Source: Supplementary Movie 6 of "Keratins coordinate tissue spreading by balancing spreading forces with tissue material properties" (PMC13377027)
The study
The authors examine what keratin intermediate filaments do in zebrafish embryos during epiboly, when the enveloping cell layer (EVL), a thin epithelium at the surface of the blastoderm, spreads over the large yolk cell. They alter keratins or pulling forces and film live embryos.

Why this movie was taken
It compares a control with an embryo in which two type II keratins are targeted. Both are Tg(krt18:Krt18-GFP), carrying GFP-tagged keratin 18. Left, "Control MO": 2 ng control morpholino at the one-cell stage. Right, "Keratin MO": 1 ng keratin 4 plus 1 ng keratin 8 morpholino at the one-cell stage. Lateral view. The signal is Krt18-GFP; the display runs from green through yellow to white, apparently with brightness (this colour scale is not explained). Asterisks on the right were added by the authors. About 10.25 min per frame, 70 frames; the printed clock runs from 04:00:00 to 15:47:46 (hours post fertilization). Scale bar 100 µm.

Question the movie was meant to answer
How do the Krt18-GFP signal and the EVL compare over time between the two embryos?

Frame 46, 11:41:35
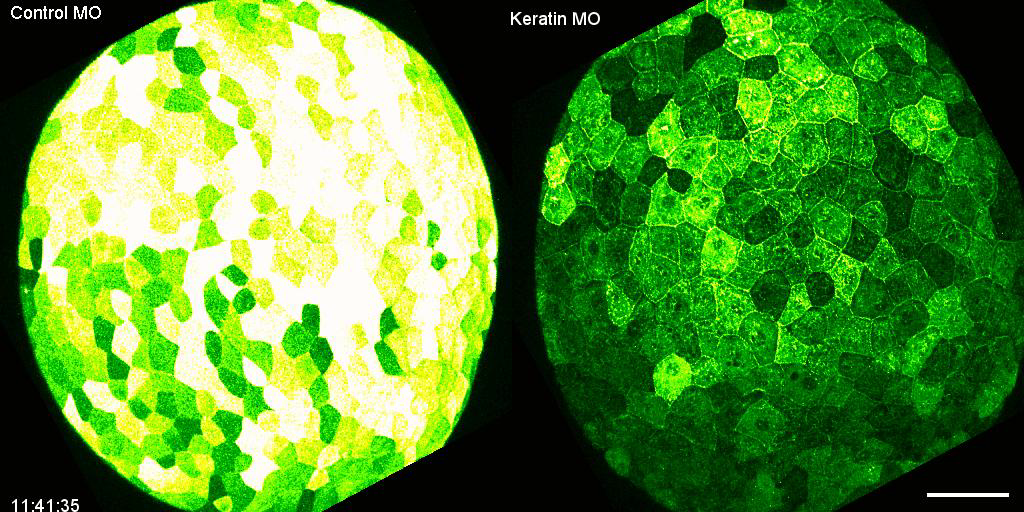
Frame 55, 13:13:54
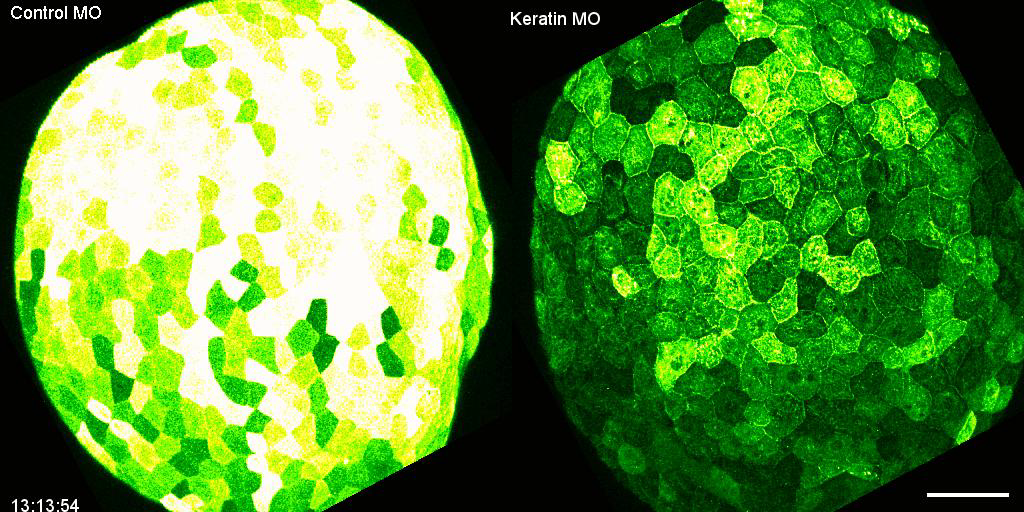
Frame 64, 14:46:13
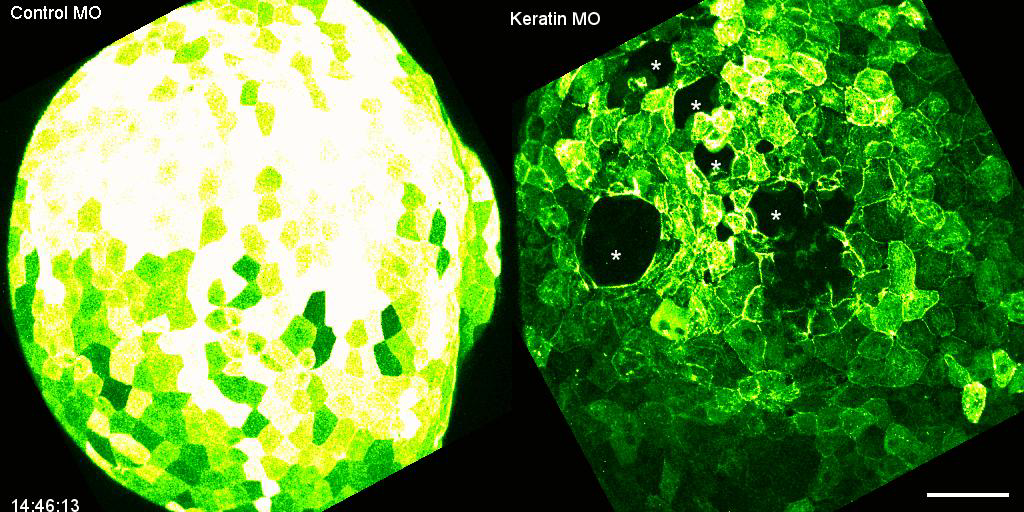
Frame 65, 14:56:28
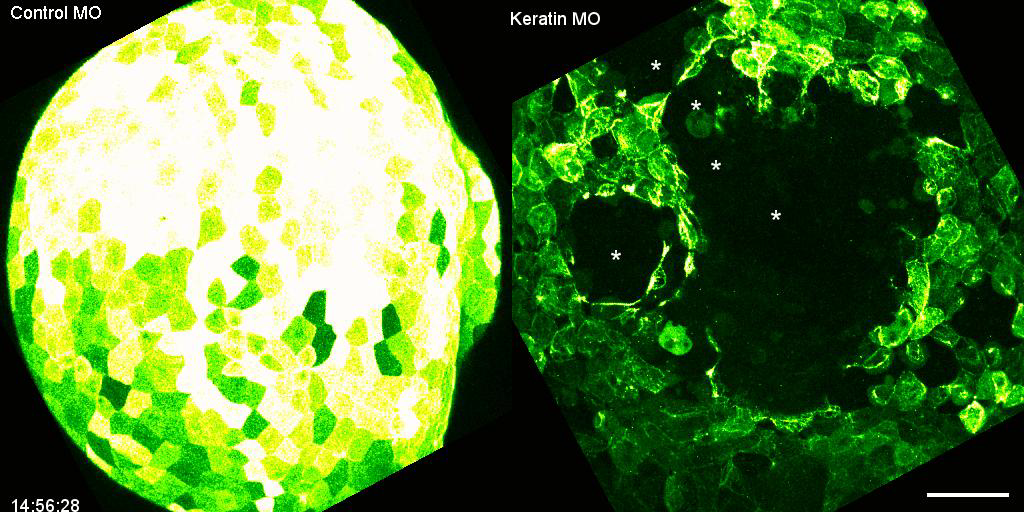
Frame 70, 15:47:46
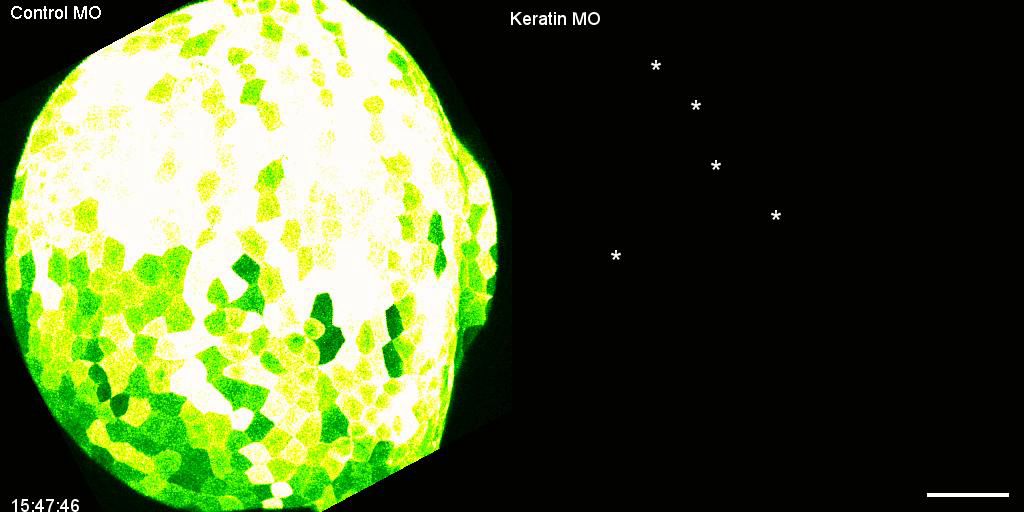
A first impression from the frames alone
Morphant EVL cells seem to stop moving vegetally and drift back toward the animal pole for about 1.5-2 h before the rupture. Seen: the bright cell above the faint vegetal rows moves vegetally from about 07:55 until about 11:40-12:00. It then moves back animalward by very roughly 60 µm by 14:46. The rounding cell shifts a similar distance between about 13:00 and 14:25, and a bright cell near the opposite flank shifts less. A bright cell on the animal-side flank hardly moves, and dim reference cells in the control stay almost still over the same period. The notes describe shrinking cells and wavy borders but no reversal. Inference: the sheet may be slipping or recoiling because its vegetal anchorage or yolk-side pull is failing, so rupture would end a slow retraction rather than start suddenly. Alternatively, the embryo may be rolling, which would also move central cells more than flank cells. Distances are read by eye from contact sheets.

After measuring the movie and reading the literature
Keratin-poor embryo skin shrinks back before it tears
In one filmed zebrafish embryo with too little keratin, the outer cell sheet moved back toward the top of the embryo and lost roughly a fifth to a quarter of its area during the two hours or so before it tore; whether it slipped over the yolk or the embryo also rolled could not be tested.

What could not be tested comes first: in the main movie no yolk or deep-cell landmark is visible and the margin leaves view by about 10:00, so slip over the yolk cannot be separated from a body roll, and the cause is untested. The area result rests on one morphant and one control.

The enveloping layer normally spreads vegetally until it covers the yolk. The first reader noticed that in the keratin 4/8 morphant a few bright cells seemed to turn round before the sheet tore. The one named cell I tracked moves about 100 µm vegetally, turns at about 12:12-12:30, and returns about 80 µm by frame 63. The sheet does the same: median +24.5 µm in frames 37-46, -6.9 in 46-54 and -31.1 in 54-63, with 5 of 5 bands animalward in the last interval, against -1.6 in the control. From frame 51, 47 of 48 band medians are animalward; frames 49-50 are mixed.

Movement alone would not convince. The intact control slides animalward by up to 44 µm/h around frames 28-36, and rotation plus shift accounts for 80-83% of the morphant's squared displacement. But a roll cannot remove area. On a sphere-corrected mesh the morphant grows about 15% in frames 37-46, is flat in 46-54 (only the middle band shrinks) and loses 20-25% in 54-63, in 3 of 3 bands; the control gains about 6%. Area rates are negative in 4 of 4 bins from frame 49, and positive in 11 of 11 control bins. So this sheet changes from spreading to contraction 2.2-2.5 h before holes open at 14:46.

One other morphant could be followed to lysis, in the E-cadherin movie. Its margin advances to 10:50, halts and draws back 10-28 µm depending on method; EVL patches move animalward while yolk texture does not. Against this, one later step moves vegetally with the yolk, correlations are poor, the margin folds, and earlier yolk and EVL moved together. Area was not measured there. The Jup-a morphant stalls without clear retraction before its film ends; others were untestable.

Failing anchorage or yolk-side pull remains an inference; shrinkage of ailing cells fits the same pixels, and rounded bright cells are obvious.

The source paper's Fig. 3 and Supplementary Fig. 3 stop speed plots near 9 hpf, and I found no mention of reversal. Rab5ab yolk knockdown already shows animalward blastoderm retraction and bursting. I call this a new case of a known kind.

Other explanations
- Roll or drift: explains 80-83% of squared displacement, and the intact control shows similar animalward motion earlier, so it probably contributes; it cannot remove 20-25% of area. No landmark test possible in the main movie. About 35% that roll is the larger part of the displacement.
- Active contraction or shrinkage of ailing cells with vegetal pull intact: rounded, brightening cells are visible. Not separable from recoil after loss of pull. About 40% as main driver of contraction.
- Post-epiboly shape change: both embryos reverse after the margin leaves view, but the control's reversal comes with area gain. About 15% alone.
- Cell misidentity or tracking error: field-wide effect, forward-backward checks, and the same code reads expansion in control and in earlier morphant frames. About 2%.
- Foreshortening: area loss 0.786 v 0.797 with sphere radius 250 or 290 px, but the sphere is assumed and the outline was clipped. About 5%.

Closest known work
Nearest opened: PMC8585776 (passages), Rab5ab yolk knockdown: epiboly arrests, the blastoderm 'retracted animal ward', high-dose embryos burst. Same: animalward retraction with reduced yolk tension and bursting. Different: yolk endocytosis rather than keratin, arrest by about 50%, failed thinning. Left as new: the keratin case, reversal late (about 12:12-12:32) and a measured EVL area loss before rupture, in one embryo.
Also opened (passages): PMC5730563, grhl3 mutants, slow epiboly and vegetal rupture, the retraction mentioned is of a yolk bulge; PMC8248263, MZsyne2b, blastoderm disintegration, no retraction found; PMC2700972, EpCAM plus E-cadherin loss, adhesion failure and lysis, no retraction found; source PMC13377027.
Abstract only: PMC2652113, betty boop, margin constricts at 50% epiboly and yolk bursts.

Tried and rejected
Dense optical flow gave no output, so patches were tracked. Many rates in the most vegetal band before about frame 36 hit the search limit of 50 µm/h and are not used. Outline widths were clipped and noisy, so the sphere radius is assumed and varied. E-cadherin margin picking by column is noisy as the margin folds; kymograph and patch shifts used as a check. The flank cells were not retested singly. Not run: per-patch sign counts, area change in the E-cadherin morphant, single-cell segmentation.

